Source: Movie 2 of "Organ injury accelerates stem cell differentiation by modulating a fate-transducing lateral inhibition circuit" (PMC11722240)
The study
The authors feed adult Drosophila females a gut-damaging toxin, bleomycin, and use live imaging, fixed tissue, genetics and modelling to study Notch-Delta signalling in midgut stem cells and their progeny.

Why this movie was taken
It is the wide-field view of an injured gut, to be compared with a healthy one. The midgut (R4 region) of a living, feeding 3-day-old fly is filmed through a window in the dorsal cuticle. NRE-GAL4, a Notch response driver, expresses UAS-TransTimer. Green is fast-folding, destabilised GFP (maturation ~0.1 h, half-life ~2 h), marking active Notch signalling. Magenta is slow-folding, stable RFP (~1.5 h, ~20 h), marking recent Notch activity. Bleomycin was fed for 48 h before imaging (25 µg/ml) and during it (10 or 25 µg/ml; the paper gives both). Single panel, projected z-stacks; white lines outline the gut at the start. Acquired every 7.5 min; clock 0 to 20.50 h. Scale bar 50 µm.

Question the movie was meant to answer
How do the green and magenta signals of individual labelled cells behave over time in an injured gut?

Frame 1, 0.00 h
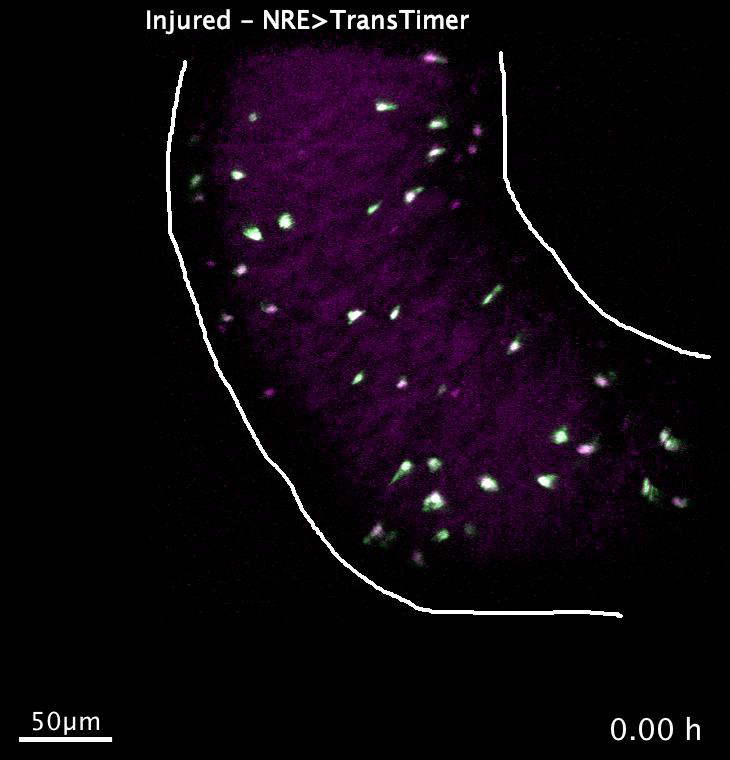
The fly midgut is an epithelium renewed by scattered basal stem cells, whose Delta activates Notch in neighbouring cells, typically their own daughters. In other work, strong, sustained Notch signalling commits a daughter as an enteroblast, which then grows into an absorptive enterocyte. Bleomycin damages enterocytes, and the gut responds by speeding up stem cell division and replacement. Here the Notch-responsive driver makes both reporters together: GFP matures and decays fast, so it follows signalling within hours, while RFP persists as a record. The experiment asks whether each cell's Notch activity rises, holds or falls during repair.

After 48 h of toxin, Notch is active in dozens of isolated cells and small clusters, probably mostly enteroblasts, separated by wide unlabelled epithelium. Most carry both proteins, so they have probably been signalling for hours. One is a tapered cell in the lower bend, whose compact core, probably the nucleus, is bright in both while GFP dominates its process. Others, including a mid-gut cell, are GFP-rich and may have switched on more recently. A few, mainly near the gut margins, show almost only RFP, suggesting that signalling has waned, although GFP could be under-detected in deeper tissue. The cells thus occupy different signalling states; one time point cannot give their direction. The diffuse RFP-channel haze is probably background from the gut or its contents.

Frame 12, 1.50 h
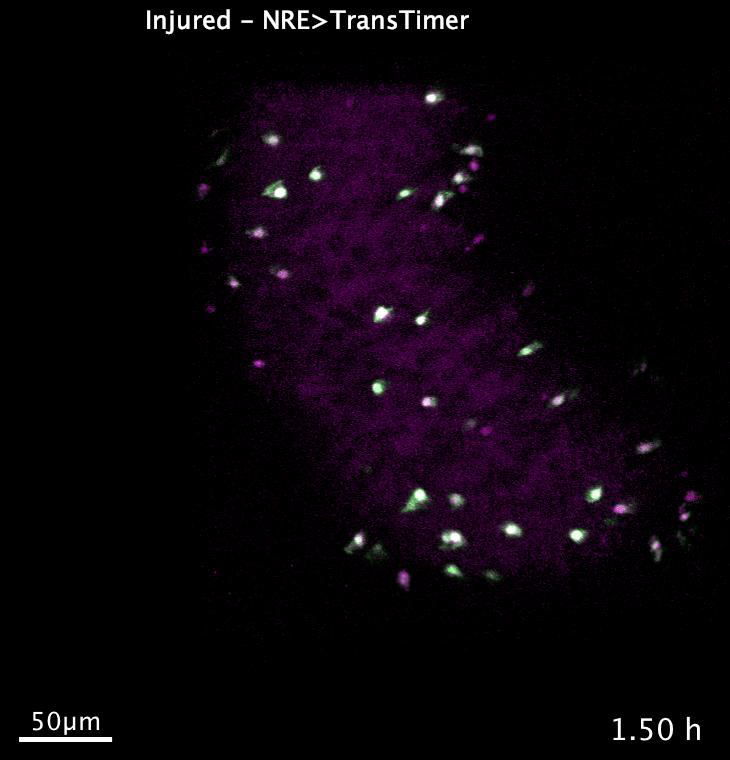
Over this interval most labelled cells hold their Notch state while the living gut bends and shifts beneath them. The strongly double-labelled cells of the lower bend, including the tapered one, keep both proteins, and a GFP-rich cell in mid-gut stays GFP-rich. With a GFP half-life of about 2 h, a complete shut-off would leave roughly 60% of the signal, so persistence here fits continued signalling but cannot yet prove it. The tapered cell's small neighbour shifts from GFP-rich to a paler, more RFP-weighted balance: its GFP falls by about a fifth while its RFP falls by less than a tenth. That could be waning Notch, RFP maturing from earlier synthesis, or changed depth.

Several cells briefly looked doubled near 0.5 h and again, as rows of repeats along the inner margin and lower bend, at 1.25 h. They were single in between and at 1.5 h, which points to gut movement during the z-stack rather than division. In the same live preparation, movement between slices produces just such duplications (PMC6277200).

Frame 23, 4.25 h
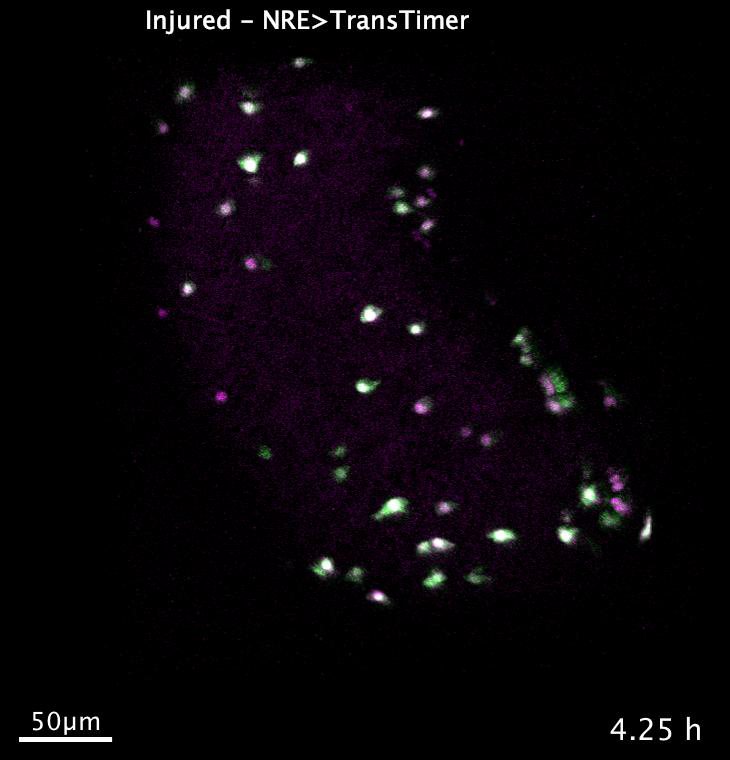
Notch appears to be switching on in new cells while established signallers stay on. Beside the tapered cell, where there was at most a trace of signal at 1.5 h, two adjacent small cells now carry dim GFP with much less RFP, and a third, almost RFP-free, lies nearer the gut margin. They emerged gradually from about 2 to 2.5 h and are still brightening, as expected if fast GFP precedes slow-maturing RFP, though a change in depth could contribute. All three are small; the third covers only about 65 µm². The adjacent pair may be sisters, but no division is visible.

The bright double-labelled cells, including the tapered one, keep strong GFP. By 4.25 h, a shut-off at the start would have left only about a quarter, so they are probably still making reporter. In contrast, one faint mid-gut cell and the tapered cell's small neighbour have become more RFP-weighted, making waning Notch more plausible. An isolated RFP-only cell shows no reactivation.

Cells along the inner margin and at the far end of the lower bend turn into rows of stripes at 4.0 and 4.25 h, as they did at 1.25 h, so these are gut movements rather than new cells.

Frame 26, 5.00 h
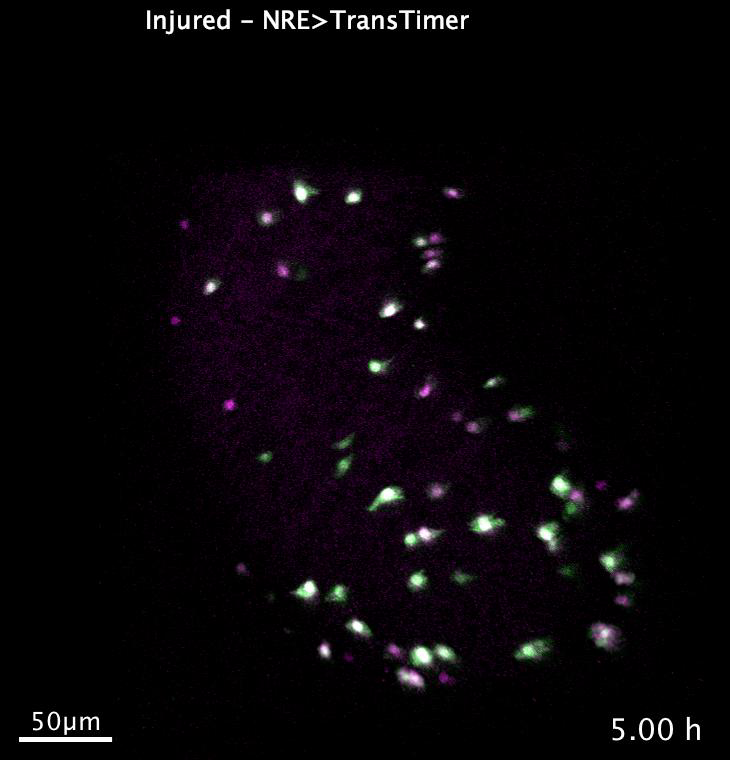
The gut itself changes more than its Notch signalling here. Mostly between 4.75 and 5.0 h, the imaged segment slides and shortens: an upper-gut cell and the tapered cell go from about 200 to 170 µm apart, probably through muscle contraction, tilting or both. Labelled cells enter view along the lower bend, many already carrying both proteins, so they are existing signallers rather than newly activated ones. Cells lost beyond the upper edge have likewise not switched off.

Among cells that can be followed, the adjacent GFP-rich pair and the third cell keep brightening in GFP, and dim RFP is now detectable in all three. That order fits recent Notch activation with slow RFP maturation lagging behind. Both members of the pair slant in the same direction at 5.0 h, which the bending tissue could explain. The tapered cell stays strongly double-labelled, while its small neighbour loses a little more GFP and the isolated RFP-only cell shows no recovery.

The striped cells of the inner margin resolve into ordinary single cells by 4.75 h, supporting gut movement as their cause.

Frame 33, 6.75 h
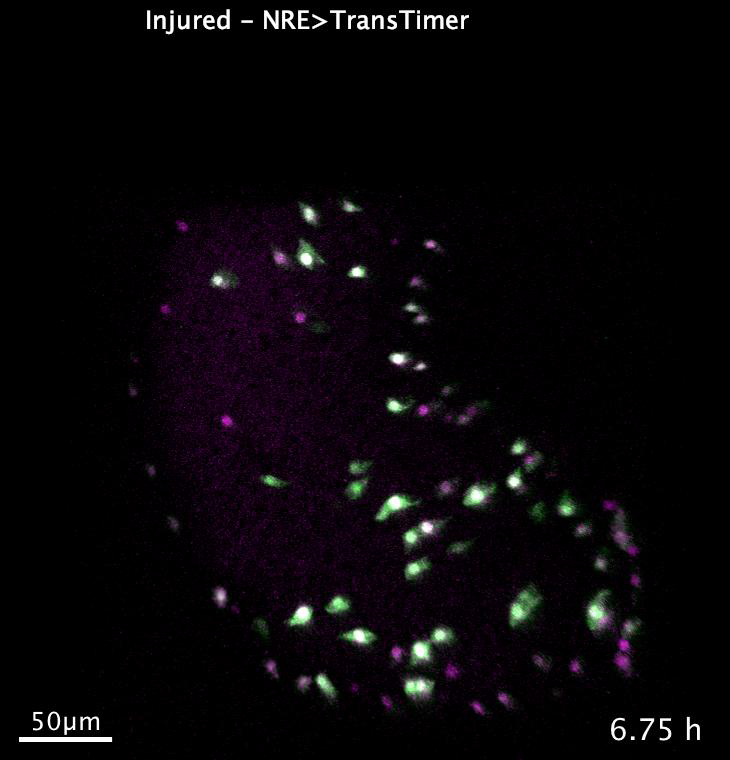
Notch output is climbing in the newly lit cells while established signallers sustain theirs and the gut moves again. In the third cell, total GFP in projection about doubles between 5.0 and 6.75 h and its footprint grows from about 65 to 110 µm²; the adjacent pair brightens too. Their RFP builds more slowly behind the GFP, as expected from its maturation and long life, so this is a continuing rise rather than a weak steady state.

The tapered cell, the two touching cells beside it and several double-labelled cells of the lower bend keep strong GFP. Shut-off at time zero would leave about 10% by 6.75 h, so their reporter is almost certainly still being made, although lingering GAL4 or mRNA could outlast Notch itself somewhat. The tapered cell's small neighbour keeps losing GFP and is now clearly RFP-weighted, so its Notch is probably waning. The isolated RFP-only cell shows no reactivation.

By 5.5 h the segment shortens or tilts further, the upper cell and tapered cell closing from about 170 to 150 µm, then to 140 µm by 6.75 h. Many RFP-weighted cells then appear together along the outer bend, so they are past signallers brought into view. A large RFP-weighted cell there seems to gain GFP in the same step, more likely through changed depth or overlap than reactivation.

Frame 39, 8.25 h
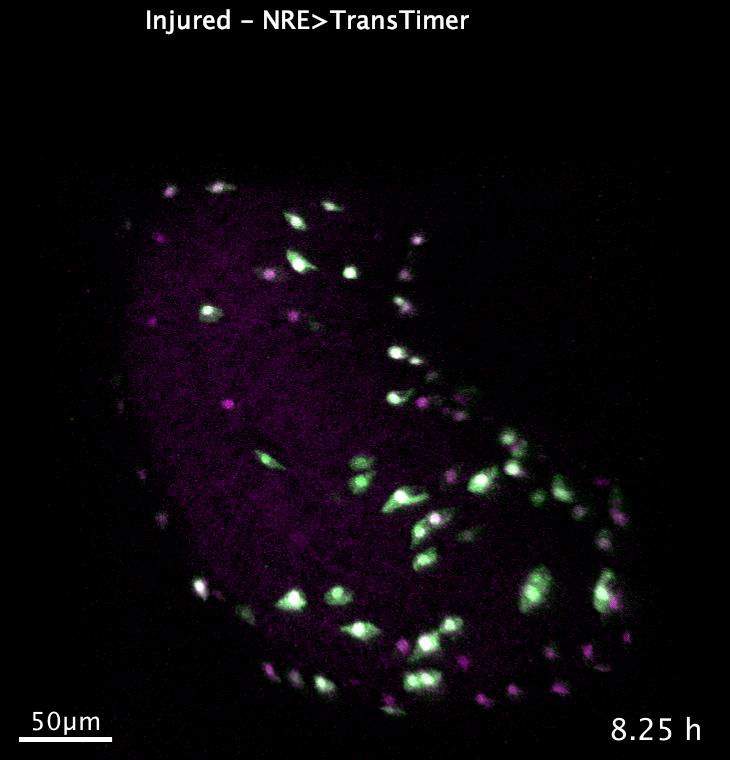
The newly lit cells are still raising their Notch output, while established signallers hold. The third cell gains about 40% more total GFP between 6.75 and 8.25 h and stretches into a thin spindle of about 145 µm², and both members of the adjacent pair brighten, with GFP-bright cores. Their RFP has risen to several times its first visible level, though it stays below that of long-term signallers. This is what a sustained rise in reporter production would give, with RFP catching up late; a shared change in depth would be unlikely to continue for five hours.

The tapered cell, the touching pair beside it and the lower-bend signallers keep strong GFP, though only about 6% of the starting GFP would remain without synthesis. The tapered cell's small neighbour fades further as an RFP-weighted cell, and the isolated RFP-only cell still shows no GFP.

At the outer bend, the large mixed-label cell resolves into a GFP-rich cell beside an RFP-weighted one, supporting overlap rather than reactivation. A large GFP-rich cell nearby may be a growing enteroblast, but its two bright spots could mean overlapping cells.

Around 7.5 h the gut shifts again, bringing double-labelled cells in at the upper edge; the later loss of RFP-only cells from the outer margin is probably also movement.

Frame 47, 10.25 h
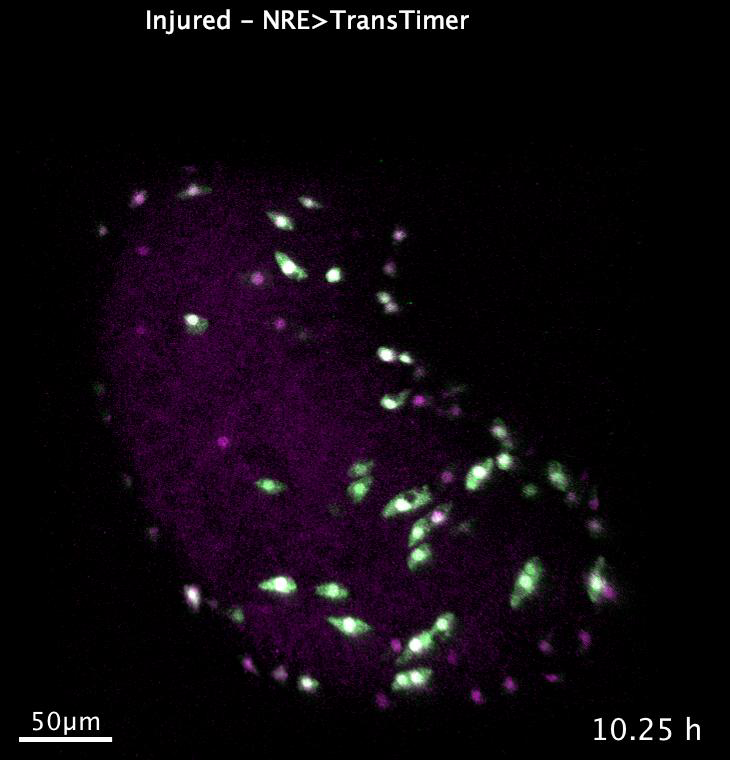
The newly lit cells reach their highest Notch output and are growing, while one member of the touching pair beside the tapered cell appears to be winding down. The third cell's total GFP has risen about fivefold since 4.25 h and levels off near 10 h. Its footprint, now about 175 µm², has grown steadily through repeated gut shifts, and its core has widened from about 4 to 6 µm. The adjacent pair also levels off, with wider cells and cores. In other work, enteroblasts grow and endoreplicate their DNA as they become enterocytes after damage (PMC5436070), so this is probably early differentiation, though a wider core does not prove more DNA.

In the touching pair, one core shifts gradually toward RFP from about 8.5 h while its partner stays GFP-rich, so waning Notch is more likely than a shared change in depth, though GFP remains in its process. The tapered cell and lower-bend signallers remain bright, although only about 3% of the starting GFP would survive without synthesis. From about 9.0 h the tapered cell's process broadens around a persistent GFP-free gap beside the core, possibly by wrapping an unlabelled neighbour or forming a vacuole.

The large GFP-rich body narrows yet keeps two cores, favouring two touching cells over one growing enteroblast. The RFP-only cell still shows no GFP.

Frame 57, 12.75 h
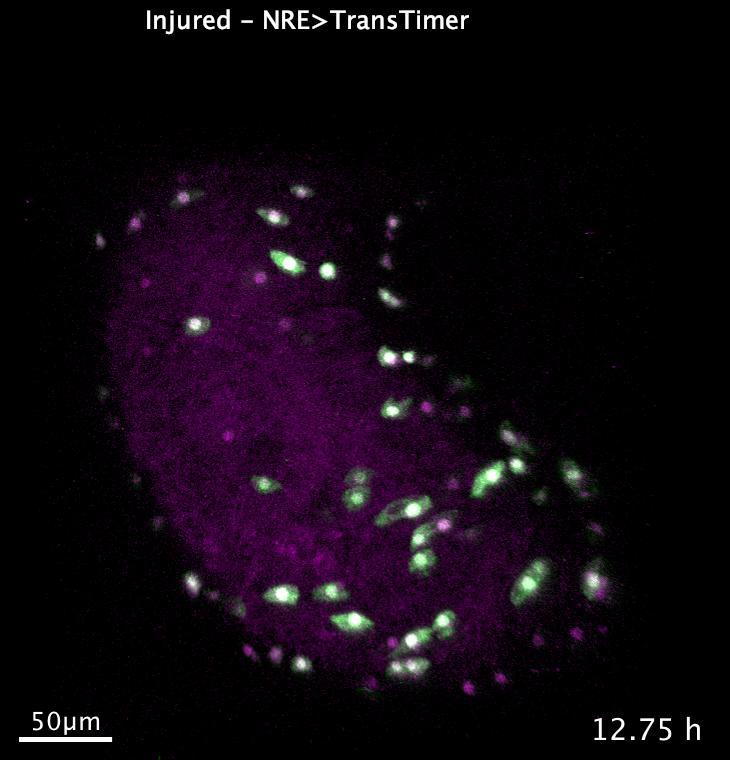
The newly lit cells have passed their peak together, while the touching pair stays split. From about 10.75 h, core GFP falls by roughly a quarter in the upper member of the adjacent pair, and by 13 to 18% in the lower member and the third cell. Because all three began to decline within about half an hour of each other, this is a shared turn rather than one cell dropping out. The fall is much slower than a complete shut-off, which would halve GFP in 2 h, and total GFP per cell drops only by about a tenth, so reporter is still being made. Their RFP, after rising for hours, no longer increases.

In the touching pair, one member keeps its RFP-rich core as its GFP fades, while the other holds nearly unchanged GFP, which strengthens the case for cell-specific waning. Most lower-bend signallers and the tapered cell persist, when only about 1% of the starting GFP would remain without synthesis. Some cells near the lower margin and upper gut turn paler, possibly because GFP is being lost or is harder to detect at depth.

The tapered cell reorganises: its core moves toward the opposite end and the GFP-poor region now lies on the other side, probably as the nucleus shifts past a thin or vacuolated area. The large GFP-rich body's second core dims but stays visible. The RFP-only cell still shows no reactivation.

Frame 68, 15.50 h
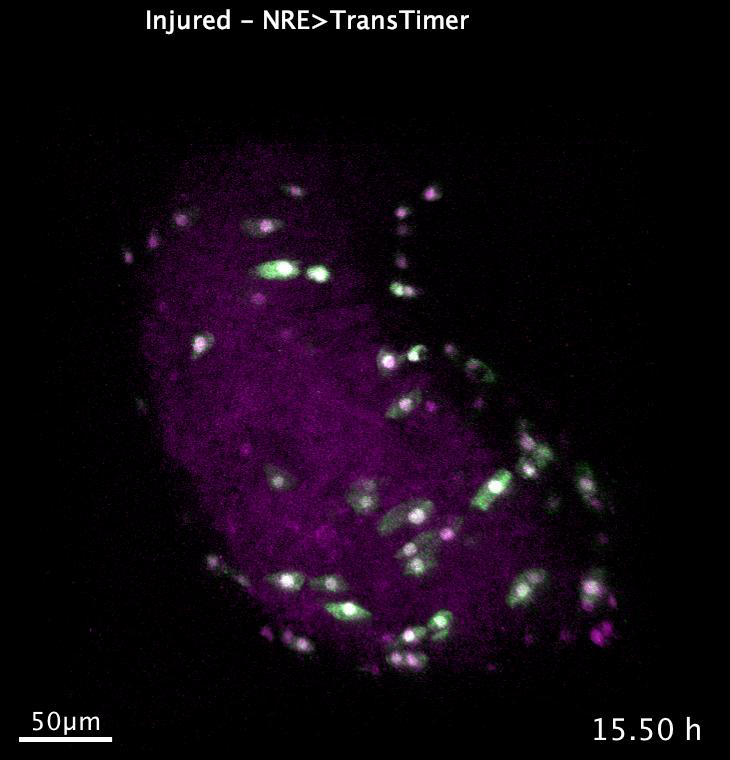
Notch output is now falling in many established signallers, while a few neighbours sustain it. The tapered cell's core stays at full display brightness until about 14.25 h, then loses GFP over the next hour while its balance moves toward RFP. The still-GFP-rich member of the touching pair follows, as do several upper-gut cells. The recently lit pair and the third cell continue the decline that began near 11 h. Stable RFP outlasting short-lived GFP is the signature of waning Notch. The third cell meanwhile widens to about 220 µm², so some of its dimming is dilution: its core GFP falls by about 30%, its total by only about 20%. In other work, Notch activity drops in enteroblasts that have enlarged (PMC8546075), which fits this order.

The gut shifts around 14.5–15.0 h, so greater depth could contribute, but a lower-bend signaller, the elongated cell near the inner margin and an upper-gut cell remain GFP-bright, which argues against a purely global loss. Saturation could hide a modest decline in those.

The tapered cell's GFP-poor gap has filled by 14.25 h, so it was a passing change in shape or overlap rather than a lasting vacuole. The large GFP-rich body shows its two cores more clearly as it dims, favouring two cells. RFP-only cells gathering at the outer margin probably reflect movement.

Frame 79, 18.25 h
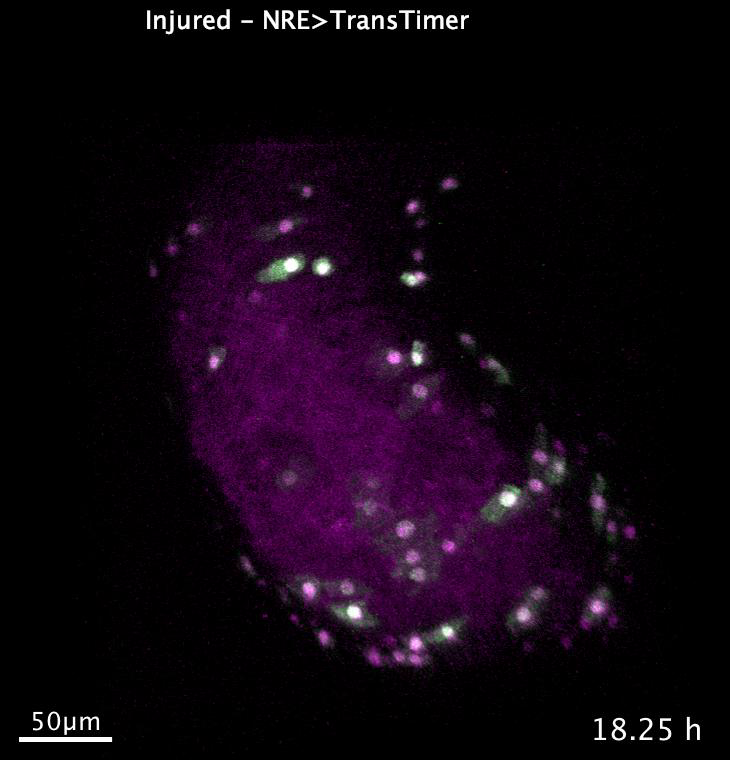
Labelled cells are now spreading out as their Notch output falls, as expected of enteroblasts becoming enterocytes. Between about 16.75 and 17.25 h the tapered cell loses its taper, and it, the GFP-richer touching cell and the cell next to that flatten into broad, angular areas of faint GFP that meet edge to edge around round cores. Their combined footprint grows from about 700 to 1,000 µm². The adjacent pair widens likewise, and the third cell, free of overlap, reaches about 280 µm², four times its size at 4.25 h. In other work, enteroblasts enlarge as they integrate among enterocytes and switch the Notch reporter off (PMC9545526). Flattening or tilt could add to the apparent spread.

Spreading also thins the signal. The third cell's core GFP falls to about 40%, what 2.75 h without synthesis would leave, but its total keeps about two-thirds, so reporter production has probably dropped rather than stopped. Near the inner margin, one cell becomes RFP-weighted while the elongated cell touching it stays GFP-bright, a contrast that favours cell-specific waning over depth, though declining fly health or bleaching could contribute. The bright lower-bend signaller dims around its core, perhaps by spreading more than by losing output.

The large GFP-rich body separates into two distinct cores, supporting two cells. The RFP-only cell, now barely above the haze, shows no reactivation.

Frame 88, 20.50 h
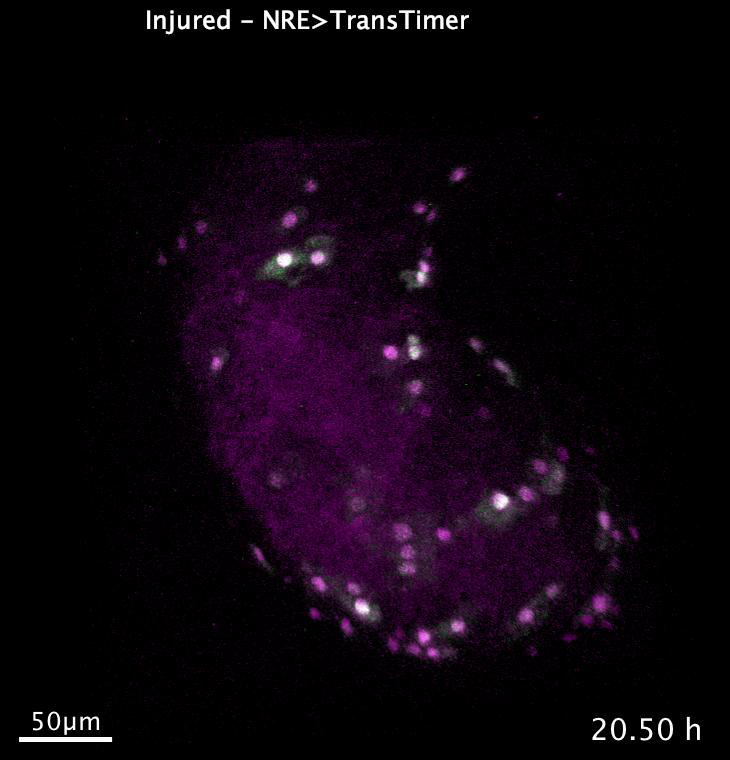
Notch output is now fading even in cells that had held out, and the fading again goes with spreading. In the upper gut, the compact cell beside the elongated signaller keeps a GFP-bright core until about 19.0 h. It then becomes RFP-weighted as faint GFP spreads around it, whereas its neighbour keeps a bright core. That contrast suggests cell-specific waning, and the sequence repeats what the tapered cell did earlier, so it is probably another enteroblast flattening toward enterocyte shape; a change in tilt could look similar.

A lower-margin cell also shifts gradually to RFP. The elongated inner-margin cell and the lower-bend signaller's cytoplasm lose GFP, although the latter's core stays bright. Without synthesis, 2.25 h would leave about 46% of the GFP but over 90% of the RFP. The formerly tapered cell keeps about half its core GFP, as shut-off predicts, but only about three-quarters of its RFP, and the haze also drops by about a fifth. Depth, dilution, bleaching or declining fly health therefore add to the loss there.

The formerly tapered cell and its neighbours stay broad and angular, with round cores, so growth toward enterocyte form remains the likelier reading. The RFP-only cell has sunk into the haze without regaining GFP. Overall, Notch held for hours in many cells, rose and then fell in a few, and mostly waned unevenly as cells enlarged.

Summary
In the fly midgut, Delta on stem cells activates Notch in neighbouring cells, and strong signalling commits them as enteroblasts that replace lost enterocytes. At 0 h, dozens of scattered cells carried GFP and RFP, so Notch had probably been active for hours; a few carried RFP alone. Through about 14 h, many cells that could be followed kept strong GFP. With a half-life near 2 h, this requires continued reporter production. Three cells switched on from about 2 h, raised GFP until about 10 h with RFP following, then declined from about 11 h. Waning was uneven: the tapered cell's small neighbour faded from the start, one member of a touching pair from about 8.5 h, and many established signallers, including the tapered cell, after about 14.5 h. As GFP fell, cells widened and flattened. One grew from about 65 µm² at 4.25 h to 280 µm² at 18.25 h, and after 17 h several met as broad, angular, enterocyte-like areas. By 20.5 h most were RFP-weighted. Repeated gut movements carried cells in and out of view, so changing cell counts do not measure Notch activation.

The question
Largely answered for single cells. Individual cells can rise and then fall within one movie (2 to 20.5 h), hold for hours before falling (0 to 15.5 h), fall early, or keep a bright core to 20.5 h; the followed RFP-only cell never regained GFP while visible. The late fall fits waning Notch, but spreading dilutes GFP, so core brightness exaggerates it: one cell's core fell to about 40% over 2.75 h while its total kept two-thirds. Bleaching, depth and declining fly health could contribute. In the paper's healthy-gut movie, three cells followed from 5 h kept bright GFP to 20.5 h and stayed compact, so long imaging alone need not cause loss or spreading. That is one gut, and it drifts partly out of view, so it cannot show which behaviours injury causes. Saturated cores and movement prevent exact rates.

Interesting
1. Touching cells diverge: one member of the pair beside the tapered cell turns RFP-weighted by 10.25 h, while its partner stays GFP-rich until about 14 h and then spreads. They may differ in Delta exposure or fate. Divergence is fairly certain, its cause unknown. Lineage tracing with a Delta reporter and later fate markers would test this.

2. The cells lit by 4.25 h show a whole pulse: GFP rises for about 8 h, RFP follows, the cells grow, then GFP falls. The paper's single-cell movie from an injured gut shows the same sequence. The rise and fall are fairly certain; that the fall marks commitment is a guess. Simultaneous stem cell, enteroblast and enterocyte markers would test it.

3. Falling GFP accompanies spreading into broad, contacting areas after about 17 h. In other work, Notch activity drops in enlarged enteroblasts (PMC8546075), which endoreplicate as they grow (PMC5436070). Spreading is fairly certain, enterocyte fate probable. A membrane label, DNA content and an enterocyte marker would test it.

